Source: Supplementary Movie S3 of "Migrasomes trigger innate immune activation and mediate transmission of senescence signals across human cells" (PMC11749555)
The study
The authors work with cultured human mesenchymal stem cells (hMSCs) and fibroblasts, comparing young (early passage) with senescent cells. They study migrasomes, vesicles about 0.5 to 3 µm wide that form on the retraction fibres of migrating cells, and ask what these carry and whether they affect other cells.

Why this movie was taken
It is the untreated control for a companion movie in which young wild-type hMSCs are given purified migrasomes from senescent hMSCs, labelled with TSPAN4-GFP (a green-tagged migrasome membrane protein). Here no migrasomes are added. Recipient cells in these experiments are early passage (P6) wild-type hMSCs; the caption for this file says only 'untreated cells'. Single panel; the frames look like greyscale transmitted light. Whether a GFP channel is overlaid is not stated; any GFP would mark labelled migrasomes. The printed clock runs from 0 to 60 min; the frame interval for this movie is uncertain. Scale bar 100 µm.

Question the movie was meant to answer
Without added migrasomes, what do the cells look like and do over the recording, and is any green signal seen in them?

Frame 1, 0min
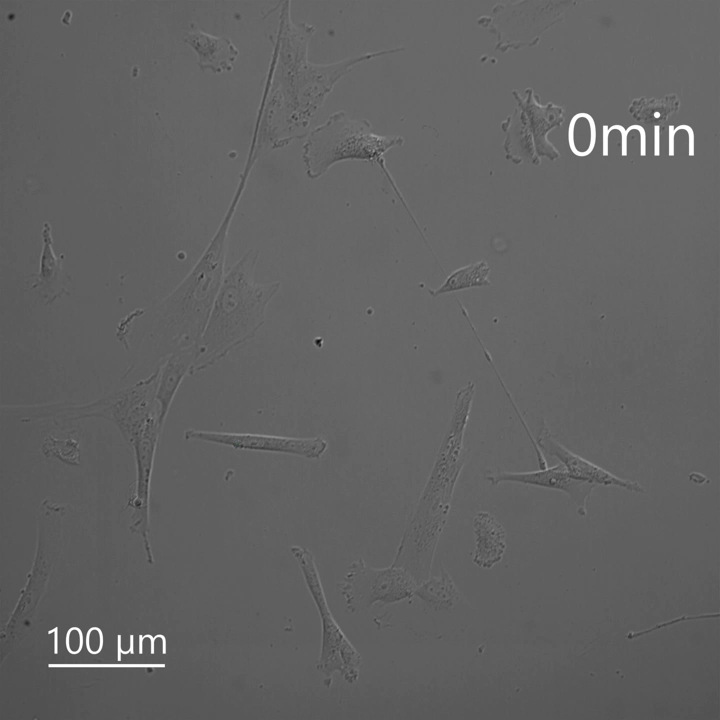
These mesenchymal stem cells crawl by pushing out an actin-driven lamellipodium at the front, gripping the substrate through integrin adhesions and pulling the rear forward with myosin. Where rear adhesions hold on, the departing membrane is drawn into retraction fibres, and in migrating cells generally tetraspanin-rich patches on these fibres, containing TSPAN4, swell into migrasomes that neighbours can take up (PMC12408842). The companion movie tests that uptake using labelled migrasomes from senescent cells. This control asks how recipients look and behave when none are added, and whether any green signal arises without them.

At the start the cells are sparse, attached and spread. Several are long spindles, as expected of hMSCs, while others are smaller with ruffled or scalloped margins, which suggests active edges, though one frame cannot show movement. One cell is clearly polarised, with a broad fan-like front and a tapered rear. From that rear a thin thread runs roughly 300 µm, past a small cell, toward a pair of spindle cells. It is probably a stretched tail or intercellular tether; its swellings, several micrometres across, look large for migrasomes, and transmitted light cannot identify them.

One very faint green-tinted speck, a few micrometres across, lies on a granular particle at the margin of the isolated horizontal spindle cell. A green channel therefore seems to be overlaid. With no labelled migrasomes added, the speck is probably autofluorescence, of a lysosomal granule or of debris stuck to the cell; early-passage MSCs have measurable autofluorescence (PMC6376004). No other cell shows green.

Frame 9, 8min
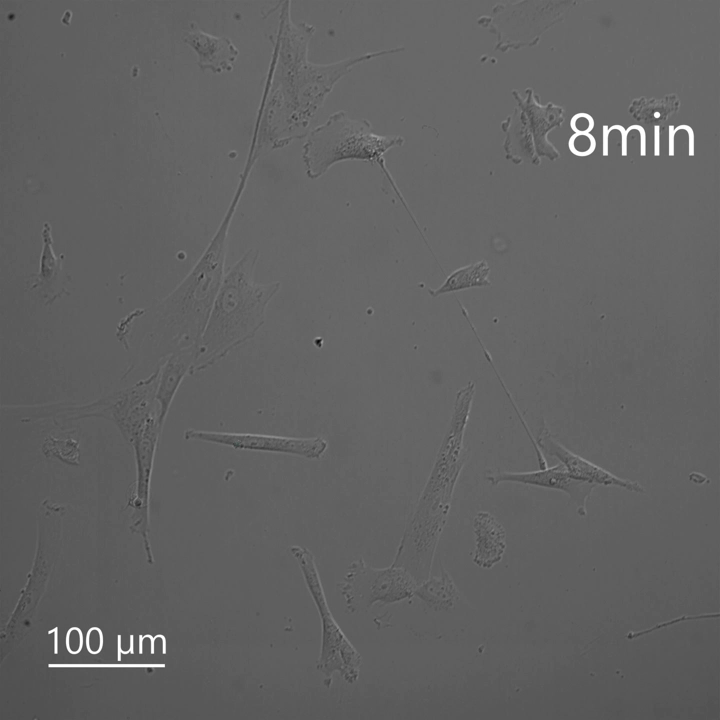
The cells' behaviour cannot be read from these eight minutes, because the same picture is being repeated. Every outline, every granule and even the fine background grain are unchanged, whereas live cells imaged afresh would differ at least in grain, and active lamellipodia usually remodel within a minute or two. The unchanged scalloped edges and fan-like front are therefore no evidence of stable adhesions, quiescence or stress, and my suggestion that these edges are active remains untested.

The long thread and its swellings are unchanged for the same reason, which leaves open whether the thread is retracting, growing or carrying material. The faint green speck on the isolated spindle also persists, but a repeated picture is not a second observation of it.

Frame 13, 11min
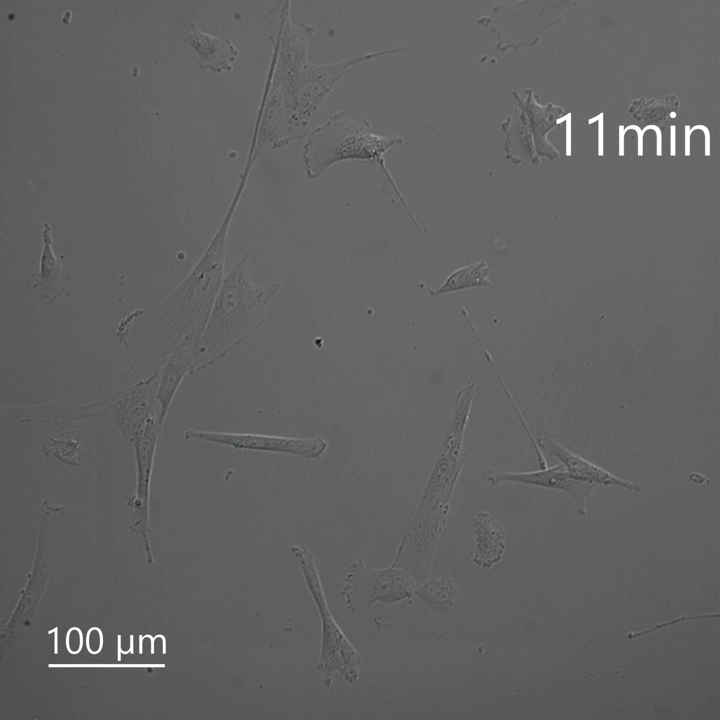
The cells show nothing new over these three minutes, because the opening picture is still being repeated. The tapered small cell beside the long thread keeps each internal granule in exactly the same place, although in living cells motor-driven vesicles often travel several micrometres within a minute. Here that says only that no new image has been taken; it does not show tethered vesicles, subdued metabolism or poorly protrusive edges.

The thread's swellings likewise give no evidence for or against growth or shedding as migrasomes. The faint green speck on the isolated spindle is the same observation as at the start, and no other cell shows green.

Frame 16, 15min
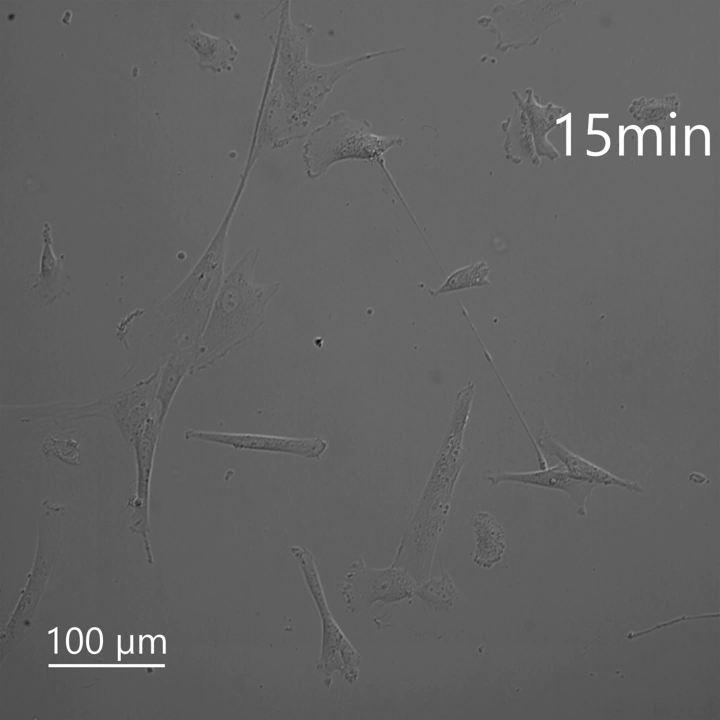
The cells are still shown by the opening picture, now held for 15 minutes, so their apparent lack of displacement carries no weight as evidence of pausing, firm adhesion or damage. A cell crawling at tens of micrometres per hour would have moved several micrometres by now, yet every cell and granule is fixed, as expected when no new image has been taken.

Whether the fan-like cell is pulling on the thread, and whether any rear is drawing out retraction fibres, is therefore still unknown. This control has so far contributed one image: attached, well-spread cells, with one faint green speck on the isolated spindle and no green elsewhere.

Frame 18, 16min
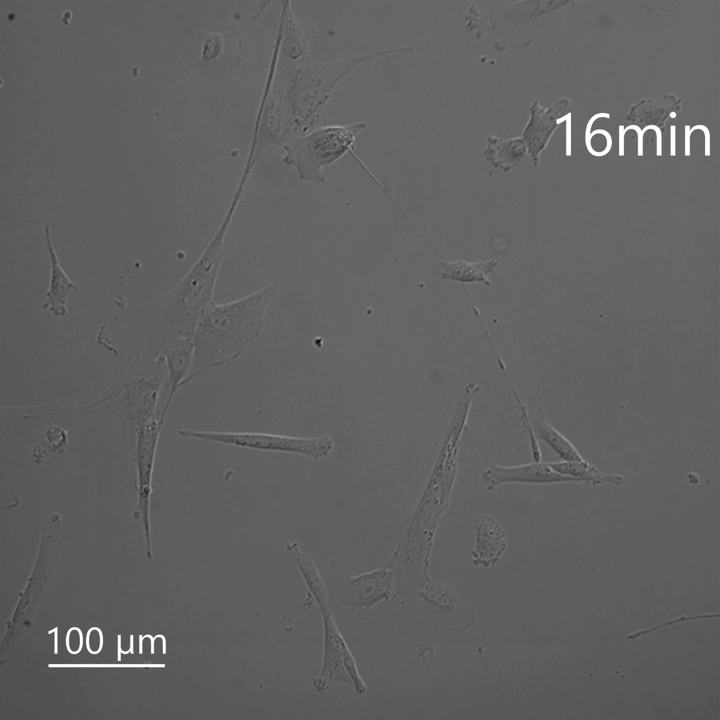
The cells are alive and motile: they remodel their edges and shift their bodies, as cycles of actin-driven protrusion and myosin-driven contraction would produce. The fan-like cell advances its front about 17 µm toward its neighbours while its thread-bearing rear draws in about 24 µm, so it becomes more compact. The small cell beside the thread changes from tapered to a box shape with spiky ends. Near the clock, two small cells that looked like one ridged mass now resolve as touching neighbours. Debris stays put, so this is not stage drift.

All this arrives in one step after 15 unchanged minutes, so a second image has now been taken. If it was taken about 15 minutes after the first, the front advanced at roughly 70 µm/h.

The thread follows the fan-like cell but is no longer straight: it bends by about 15° at the box-shaped cell and again beside the spindle pair, probably because it is held at these places while its end moves. Its two main swellings separate from about 43 to 50 µm, and a tiny bead between them keeps its proportional position, which favours stretching over independent transport. The faint green speck remains on its granular particle on the isolated spindle, weaker than before; no other cell shows green.

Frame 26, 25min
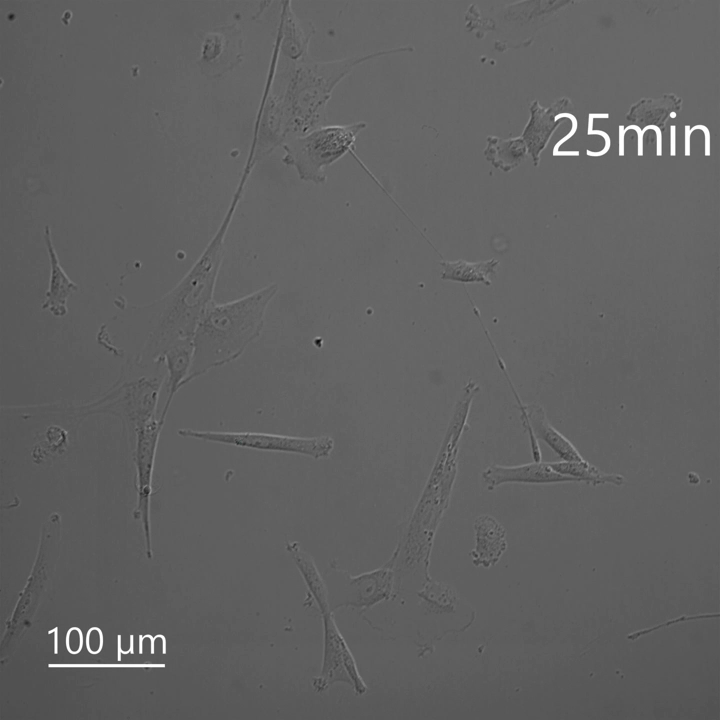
The cells show no further change over these nine minutes, because this is again a single held image; they have not necessarily stopped. The compact, formerly fan-like cell, the box-shaped cell with spiky ends and the touching pair near the clock keep identical outlines, and even their internal granules stay in place. Cells that had just reshaped their edges and moved tens of micrometres would be unlikely to halt everywhere at once, so this supports the earlier inference of sparse sampling. The stillness therefore says nothing about adhesion, lamellipodial activity or vesicle traffic.

The thread keeps its bends at the box-shaped cell and beside the spindle pair, and its swellings keep their new, wider spacing, so nothing new is learned about the forces on it. No retraction fibre or migrasome can be seen forming, but brief events between samples would be missed. The weak green speck on the isolated spindle is unchanged, but a repeated image adds no independent evidence to the control.

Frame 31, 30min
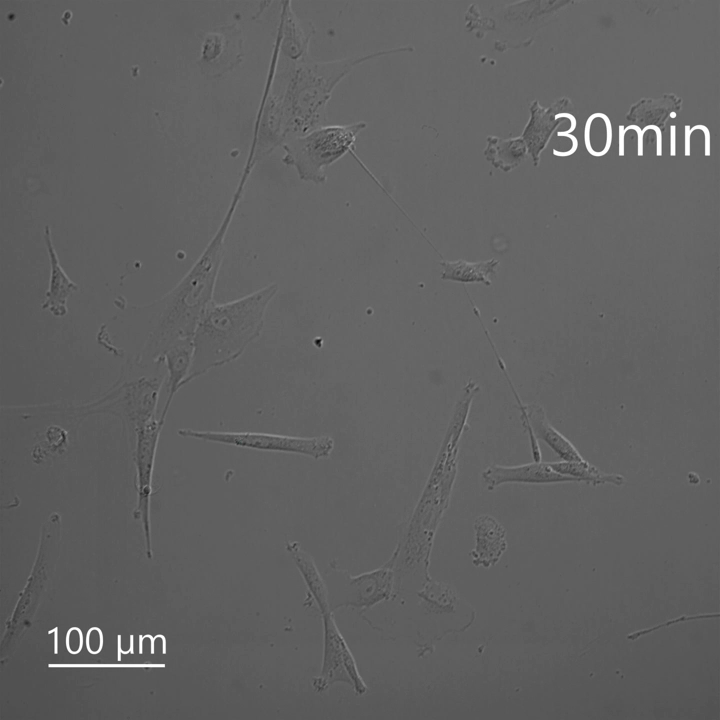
The cells show no change over these five minutes. The compact, formerly fan-like cell, the spiky box-shaped cell and the touching pair keep the same outlines and internal granules, so this is still the held image and says nothing about whether they are crawling, contracting or resting.

The image has now stayed the same from 16 to 30 min, about as long as the first hold, which suggests a new picture roughly every 15 clock minutes. On that reading the fan-like cell's front crawled at about 70 µm/h between the first two samples, while its rear came in faster, at nearly 100 µm/h. The difference fits myosin contraction drawing in the rear as the cell became compact, which can outpace steady crawling.

The thread keeps its bends and its swellings stay in place, and no migrasome can be seen forming. The faint green speck on the isolated spindle persists in the repeated picture, which adds nothing to the control.

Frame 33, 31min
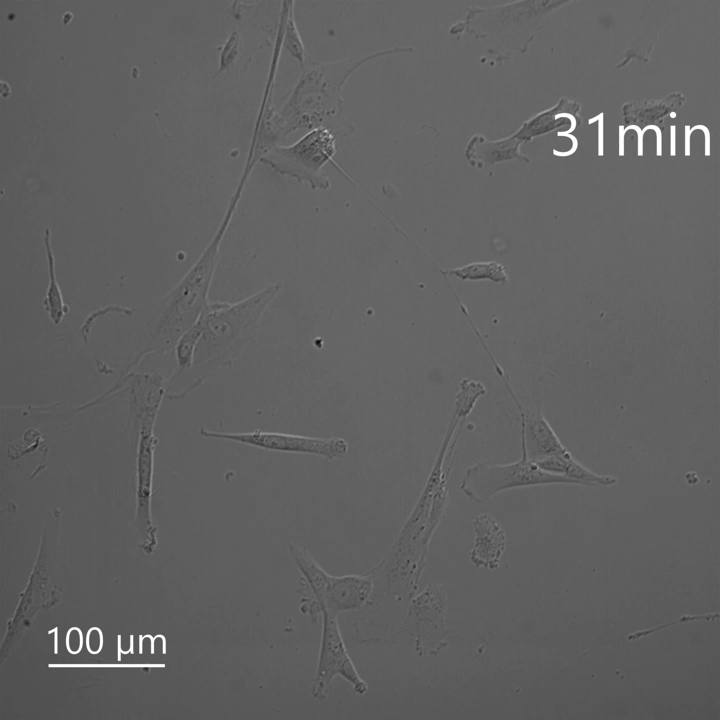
The cells are migrating again, with fronts pushing out and rears drawn in, and this jump after another 15-minute hold supports a real interval of about 15 clock minutes. The isolated horizontal spindle advances its blunt front about 11 µm and brings its thin rear forward about 18 µm, so it shortens, as expected when myosin contraction pulls in a released rear. The touching pair near the clock stretches to a narrow contact as one cell extends a lobe away. This may be contact inhibition of locomotion, though they have not separated.

The small boxy cell shifts off the long thread but leaves a tapered tail attached just where the thread bends, so it is probably the holding point. A second, sharper bend lies beside the spindle pair. The compact cell's rear pulls away roughly 20 µm, and the two main swellings move apart in opposite directions, from about 50 to 60 µm, with the small bead still near the same proportional position; this favours stretching over one-way transport. No migrasome can be identified.

The faint green speck on the isolated spindle is gone, although a granular particle still sits on that cell. Bleaching, a focus change or loss of the emitting particle could explain this; no cell shows green now.

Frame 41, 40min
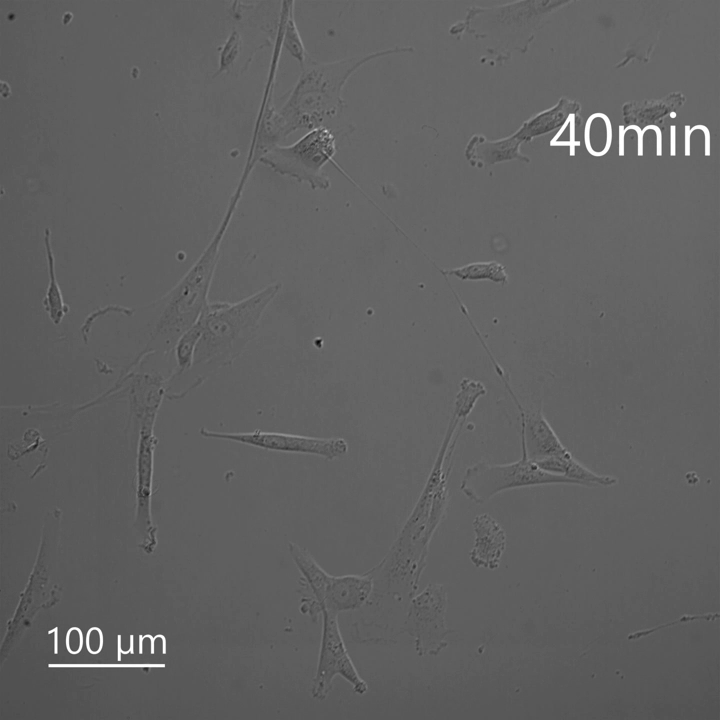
The cells show no change over these nine minutes. The isolated spindle, the pair joined by a narrow contact and the small cell with its tail on the thread keep the same outlines and granules, so this is most likely the image sampled near 31 min, still held. The cells were probably still moving between samples, but the stillness cannot tell us whether the pair goes on to separate, which would be the real test of contact inhibition of locomotion.

The thread stays intact, bent where the small cell's tail joins it, and its swellings keep their spacing. The bend fits a sideways pull by that cell or a fixed anchor there; only a new position of the cell could distinguish these. No migrasome can be identified. No green signal appears in any cell, but a repeated image adds no independent control evidence.

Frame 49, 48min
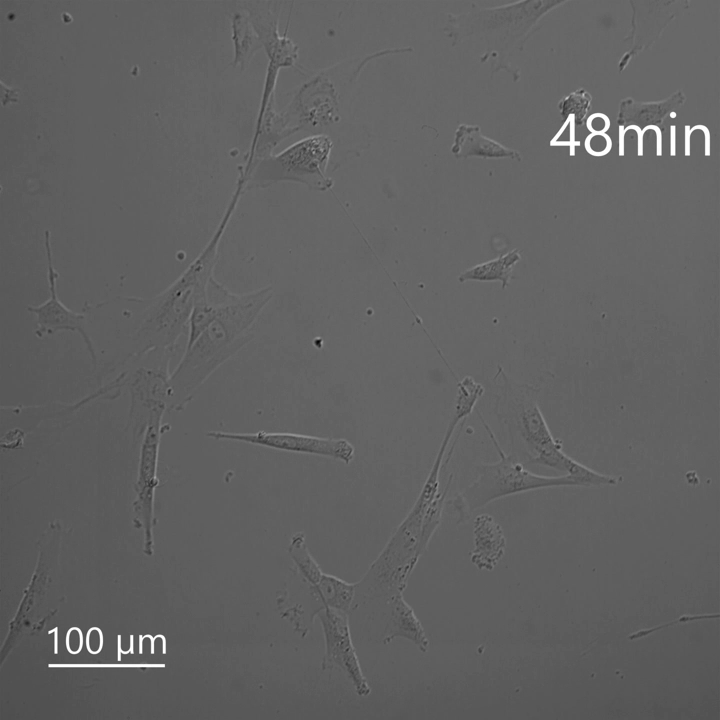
The touching pair near the clock has separated, which fits contact inhibition of locomotion. One cell advances its lobed front about 13 µm and draws its rear into a taper. Its partner contracts into a compact, granular mass, perhaps recoiling as the contact broke. Early mitotic rounding or injury could look similar, though its irregular outline does not particularly suggest mitosis.

The small cell has let go of the long thread and now has a forked end. The thread has swung about 40 µm sideways and runs nearly straight from the compact cell to the lower spindle of the pair, crossing the tip of another spindle. The small cell's release probably explains only part of this: the sharp bend beside the spindle pair has also straightened, and the thread's foot has moved about 18 µm. A line pulled straight after losing two side holds suggests tension and little attachment to the substrate along this stretch. Its main swellings are now about 73 µm apart, so the stretch between them keeps lengthening although the whole thread is no longer than before.

Elsewhere, a teardrop-shaped cell spreads into a star and the horizontal spindle advances about 5 µm, so untreated cells vary widely in motility. The jump near 46 min again fits 15-minute sampling. No migrasome can be identified, and no green signal appears.

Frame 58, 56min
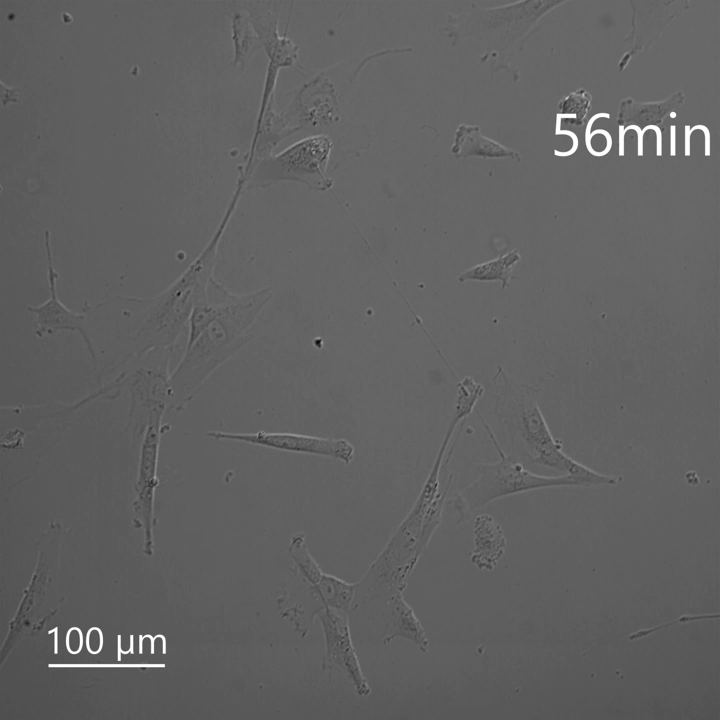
The cells show no further change over these eight minutes, so this is most likely the image sampled near 46 min, still held, and not a real pause in migration. The separated pair, the fork-ended small cell and the star-shaped cell keep the same outlines and granules. The compact partner therefore cannot yet be assigned to recoil, mitotic rounding or injury: re-spreading, division or blebbing in a later sample would distinguish them. One separation between two sampled images also fits chance divergence as well as contact inhibition of locomotion.

The thread stays nearly straight with its swellings in place, which adds nothing about its tension, and no migrasome can be identified. No green signal appears. If the 15-minute sampling is right, the control so far rests on about four independent images, the first two with one faint green speck on a single spindle and the later two with none. That is enough to show that untreated cells move and reshape, but too sparse to follow protrusion or vesicle traffic.

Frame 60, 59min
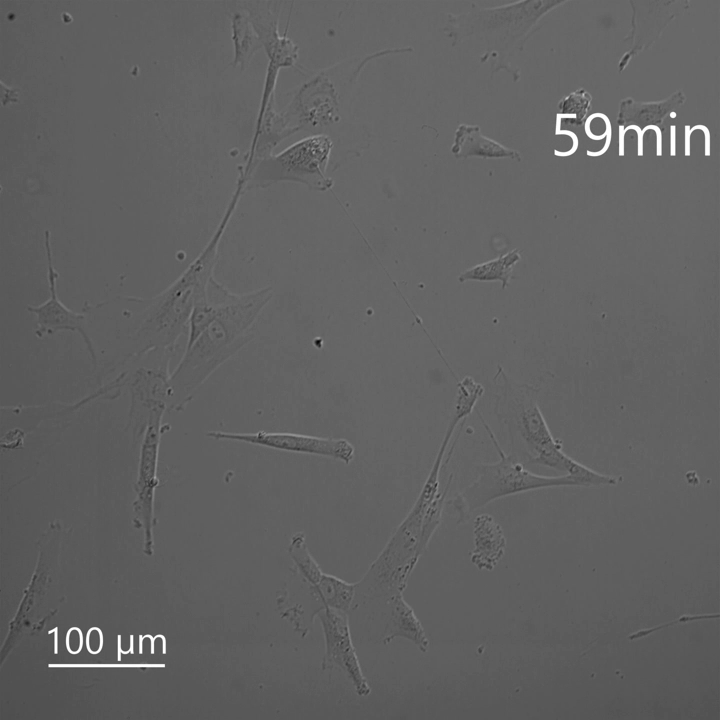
The cells show no change over these three minutes: the separated pair, the fork-ended small cell and the horizontal spindle keep the same outlines and granules. This is most likely still the image sampled near 46 min, so it says nothing about whether they are moving. The compact partner's fate stays open, as does whether the separated pair keeps moving apart.

So far, untreated cells crawled, contracted, spread and broke contacts, and none was seen to divide or detach. That gives a baseline of ordinary, varied motility for the companion movie. The long thread stretched between its swellings and swung sideways but was never resolved into identifiable migrasomes.

The first two samples carried one faint green speck on a granular particle of the isolated spindle, and the next two carried none. The green channel is therefore probably overlaid, and the absence elsewhere is informative down to its display threshold. The speck shows that a weak spot can arise without added migrasomes, so a single faint speck in treated cells would not prove uptake.

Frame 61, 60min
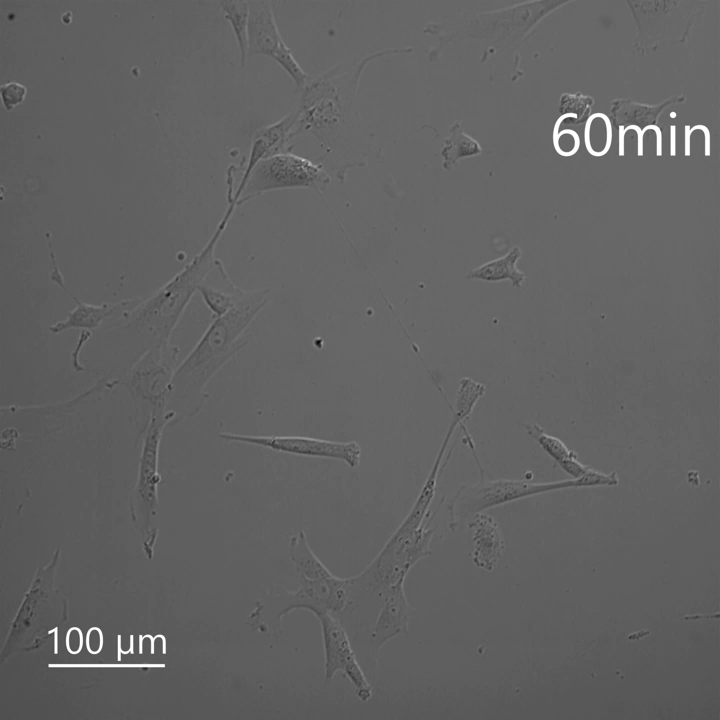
Retraction now dominates: several cells pull in their trailing ends and, in places, leave membrane behind. The lobed cell near the clock advances its front about 7 µm while its rear recoils roughly 33 µm, so release of a stretched, adherent tail probably outpaced crawling. A faint line behind it may be a short retraction fibre. The long process that ran up past the compact, formerly fan-like cell loses its upper stretch and now ends beside that cell in a swollen stub, roughly 70 µm short of its former tip, so it probably recoiled. The upper cell of the spindle pair contracts to a dense rod. At the left edge the star-shaped cell shifts away while its long upper process thins to a beaded strand that still seems joined to it. At the lower right edge, a continuous tail becomes separate pieces. These structures look larger than migrasomes, and transmitted light cannot identify them.

The compact partner stays granular and becomes squarer without dividing or re-spreading, which weakens mitotic rounding but leaves injury open. On the long thread the upper main swelling shifts about 24 µm and the lower about 43 µm, widening their spacing from about 73 to 95 µm. The small bead between them stays near the same proportional position, so this stretch is probably still lengthening, with no sign of independent transport.

This jump again fits 15-minute sampling, giving about five images. No green signal is visible.

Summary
Adherent mesenchymal stem cells move by pushing out an actin-rich front, gripping the substrate and pulling in the rear with myosin. In general, stretched rear membrane can become retraction fibres that bear migrasomes (PMC12408842). Here, changes appear only near 16, 31, 46 and 60 min, so the hour contains five independent images, and stillness between them is not rest. By 16 min the fan-like cell had advanced its front about 17 µm, drawn in its rear about 24 µm and compacted, trailing a long thread. By 31 min two touching cells were joined only by a narrow contact, and by 46 min they had separated. By then the small cell had also let go of the thread, a second bend beside the spindle pair had straightened and the thread's foot had moved, and the thread had swung about 40 µm sideways, so it was probably under tension. At 60 min several cells had drawn in their rears or processes, leaving strands and fragments. The isolated spindle ended about 28 µm farther on. No division was seen, and no strand or fragment could be identified as a migrasome.

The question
The movie answers this partly. It shows clearly that untreated cells are sparse and attached, range from long spindles to small ruffled or compact cells, and crawl, contract, spread and break contacts; comparing 0, 30, 46 and 60 min shows this. Green is almost absent: one very faint speck lies on a granular particle on the isolated spindle in the first two images and is gone from 31 min, and no other cell shows any. A green channel is therefore probably overlaid. The brightest spots in the companion movie are several times stronger, although it contains faint ones too. The speck here is probably autofluorescence, of a cell granule or of attached debris, so one faint spot in a treated cell would not by itself prove uptake. Five images are too few to follow protrusion or vesicle traffic. This movie alone cannot show whether migrasomes change behaviour, which needs comparison with the companion movie.

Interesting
First, the long thread seems to transmit force and stretches unevenly. It bent where the small cell held it and beside the spindle pair, and straightened once both holds were lost. Its two main swellings separated from about 43 to 95 µm over the hour while the whole thread stayed near 300 µm, and a small bead between them kept roughly its proportional position. That favours local stretching over independent transport, with material probably drawn in at the lower end. It is probably a tail or tether largely free of the substrate. I am fairly confident of tension, not of identity. Laser cutting, with membrane, actin and TSPAN4 labels, would test this.

Second, retracting cells leave strands and pieces larger than migrasomes: a beaded strand still joined to the star-shaped cell, and pieces of a broken tail at the lower right edge at 60 min. These could be rear membrane thinned or broken without migrasome assembly. I am fairly sure the tail broke and unsure what the beads are. Faster imaging with nuclear and TSPAN4 labels would show their origin.

Third, motility differs sharply: a granular, scalloped cell below the spindle pair barely moves while neighbours travel tens of micrometres. It could be damaged, senescent or strongly adherent; I am unsure which. Viability dye, senescence markers and adhesion labels would distinguish these.

